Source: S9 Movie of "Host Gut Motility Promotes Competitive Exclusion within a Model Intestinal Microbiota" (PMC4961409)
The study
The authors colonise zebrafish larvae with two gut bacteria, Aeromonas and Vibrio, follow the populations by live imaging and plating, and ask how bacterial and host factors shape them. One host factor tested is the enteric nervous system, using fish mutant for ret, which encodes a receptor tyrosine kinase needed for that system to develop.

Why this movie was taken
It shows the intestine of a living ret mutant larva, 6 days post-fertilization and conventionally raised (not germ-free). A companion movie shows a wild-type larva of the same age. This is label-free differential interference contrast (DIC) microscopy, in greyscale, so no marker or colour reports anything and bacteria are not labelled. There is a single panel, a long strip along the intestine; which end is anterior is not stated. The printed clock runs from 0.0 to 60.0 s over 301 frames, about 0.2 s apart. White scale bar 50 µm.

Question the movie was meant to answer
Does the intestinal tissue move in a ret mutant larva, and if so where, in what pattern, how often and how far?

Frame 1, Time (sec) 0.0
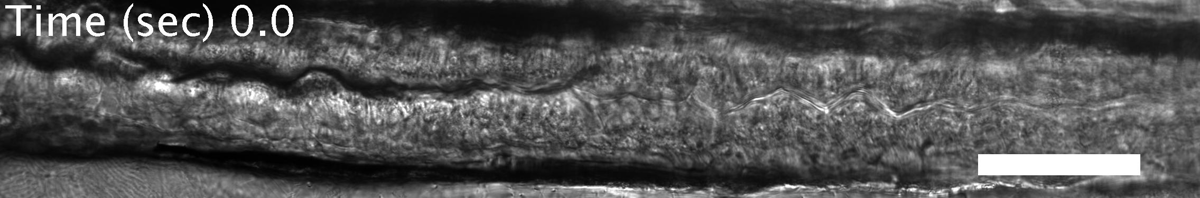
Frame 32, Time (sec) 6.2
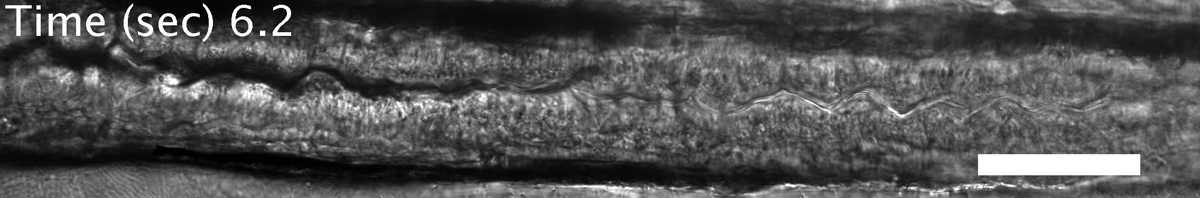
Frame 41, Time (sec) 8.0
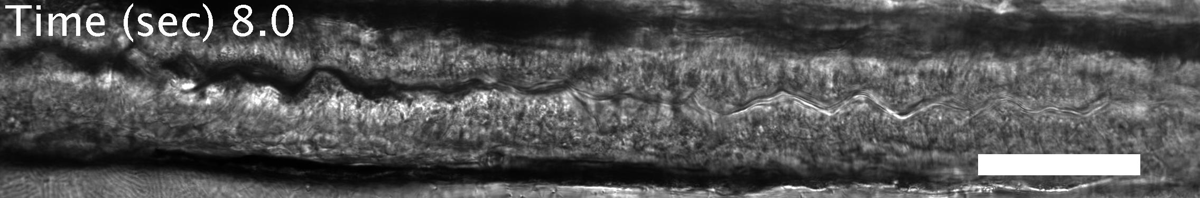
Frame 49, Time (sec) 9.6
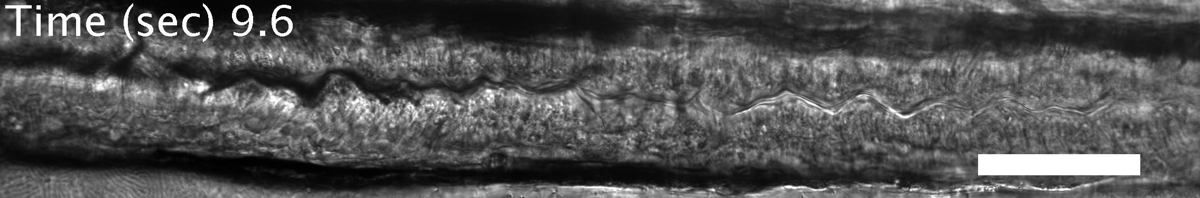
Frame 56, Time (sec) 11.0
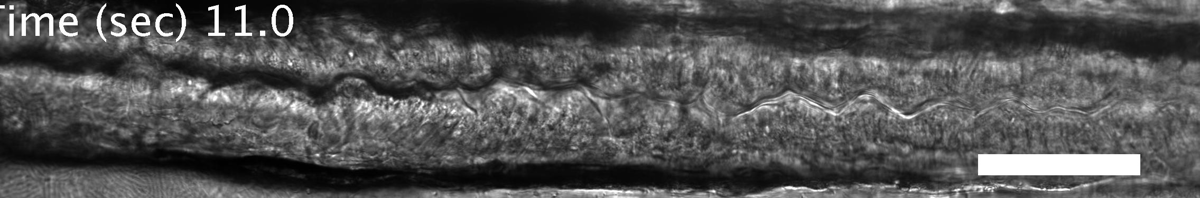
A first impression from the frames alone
A gut expected to lack enteric neurons repeats a directional travelling movement about every 28 s. Seen: the push passes the same sites in the same order in two cycles: rounded fold about 8-11 s and 36-39 s, central crease about 11-13 s and 39-41 s, near zigzag about 14-18 s and 42-45 s. A third onset begins near 58 s. Known from other work: many ret mutant larvae have rarer, slower or missing forward waves. Inference: muscle or interstitial pacemaker cells may set both timing and direction without enteric neurons. Genotype and neuron loss cannot be seen here, and regularity rests on two full cycles.

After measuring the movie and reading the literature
Gut wave recurs in one ret mutant larva
In one fish larva with a mutation that removes most gut nerve cells, a wave of tissue movement crossed the imaged stretch of gut twice in the same direction, about 27.6 seconds apart; the source paper already reports rhythmic contractions in such mutants and cites this movie.

What cannot be tested comes first. The film carries no neuron stain, no nerve blocker and no calcium signal, and there is no second ret movie. It cannot show what drives the wave, or that neurons are absent in this fish.

What is seen is clear. Tissue is pushed rightward and then returns, from the open-cleft end to the zigzag end, in 2 of 2 complete waves in 1 of 1 mutant larva. The waves match best 27.6 s apart (pooled r 0.88), with the same lag in all thirds of the gut; raw image similarity gives 27.2 s. Each wave crosses 348 µm in about 9 s, faster at the left, and shifts tissue about 7-8 µm. The body wall above the gut is steady and without direction. The first reader's sites and times hold, but the third onset does not: at 60 s the tissue resembles the stage before the push. With a single interval, lasting regularity is unproven.

Some measurements weaken the picture. The slowing is uneven, right-end peak times scatter, and summed displacements leave residuals up to about 4 µm. Strips below the gut gave no usable drift check.

The proposed cause is plausible but undecided. The authors call these mutants essentially without a functional enteric nervous system; a later paper says a few neurons remain. Chick gut waves persist without neuronal activity, but crest-ablated chick jejunum has misplaced origins and waves running mostly both ways, so direction is the less secure half. I give a mainly non-neuronal wave about 0.6 and leftover neurons about 0.27.

The wild-type companion has a looser recurrence at 32.2 s, with a leftward left end and an extra leftward shift. The paper's 6 dpf colonisation groups have median periods of about 27-30 s, so this interval is ordinary for the age. The same allele at 7 dpf was found to have rarer, slower or lost waves; age, selection of the example or differences between fish may explain this. Nor does this movie pair show the lower mutant amplitude of Fig 6A.

The source paper already reports rhythmic contractions in ret mutants, citing this movie. What is left is the interval, speed and direction of one fish. A worthwhile check is the period in the authors' own 21 mutant and 29 control recordings at 6 dpf, analysed by a method that yields frequency.

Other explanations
Residual enteric neurons pace or steer the wave: about 0.27, inference. For: few neurons remain in ret mutants; in partly colonised ret heterozygotes wave endpoints track the last neurons. Against: 2 of 2 waves cross the field unbroken, but the field is only 373 µm and neurons were not imaged.
Nerves from outside the gut or circulating signals: about 0.07, untested.
Mislabelled fish: about 0.04; genotype is not visible, the legend says ret mutant.
Drift, whole-animal motion or looped film: under 0.02; body wall above the gut is steady and directionless, no repeated frames, and the two waves differ in speed and amplitude.
Separate from cause: two similar waves need not mean a steady rhythm; one interval cannot tell.

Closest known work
Nearest: PMC4961409 (source, opened): rhythmic contractions in ret mutants, citing this movie. Left over: this fish's interval, speed and direction as numbers.
PMC5130169 (opened; its figures not seen): same allele hu2846, 7 dpf, motility maps. Forward waves in ret-/- are lost in some and less frequent, shorter, slower with longer intervals. Same: some forward waves remain. Differs: this 6 dpf fish has an interval usual for the age.
PMC5319669 (opened): chick waves insensitive to tetrodotoxin and in aganglionic hindgut; cites Holmberg zebrafish 3-7 dpf at 10-50 mHz and 10-25 µm/s (here 36 mHz, 37-40 µm/s, faster than that range).
PMC8874353 (opened): crest-ablated chick jejunum keeps waves; origins misplaced, mostly bidirectional.
PMC8821699 (opened): intact larvae, regular weak caudal movement 1.1-1.7 cycles/min, about 3 µm/s at 8 dpf; much slower than here.
PMC5331947 (opened): sox10 mutants lack an ENS and have diminished rhythmic activity; ret keeps a few neurons.
PMC11708011 (opened): 6 dpf larvae about 1.9-2.1 contractions/min; amplitude can change without frequency.
PMC12702922 (opened): human aganglionic colon; the outcome was not in the passages returned, so not used.

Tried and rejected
Drift, duplicate frames and brightness change as the source of the wave: rejected, though the strips below the gut could not be used. Direction against a shuffle null and the body wall: the gut stands clear of both. Third cycle: not established. Slower wave than wild type: not claimed; S8 segments gave 67-167 µm/s in the middle but reversed sign at the ends, one fish each. Lower amplitude than wild type: not seen in this pair. S3 and S7 as period controls: not usable, signal dominated by bacteria and saturation. Searches for another ret zebrafish velocimetry or period study found only PMC5130169; Holmberg's originals were not read.
Cannot be run here: neuron staining, nerve blockade, calcium imaging, longer records, more ret fish.

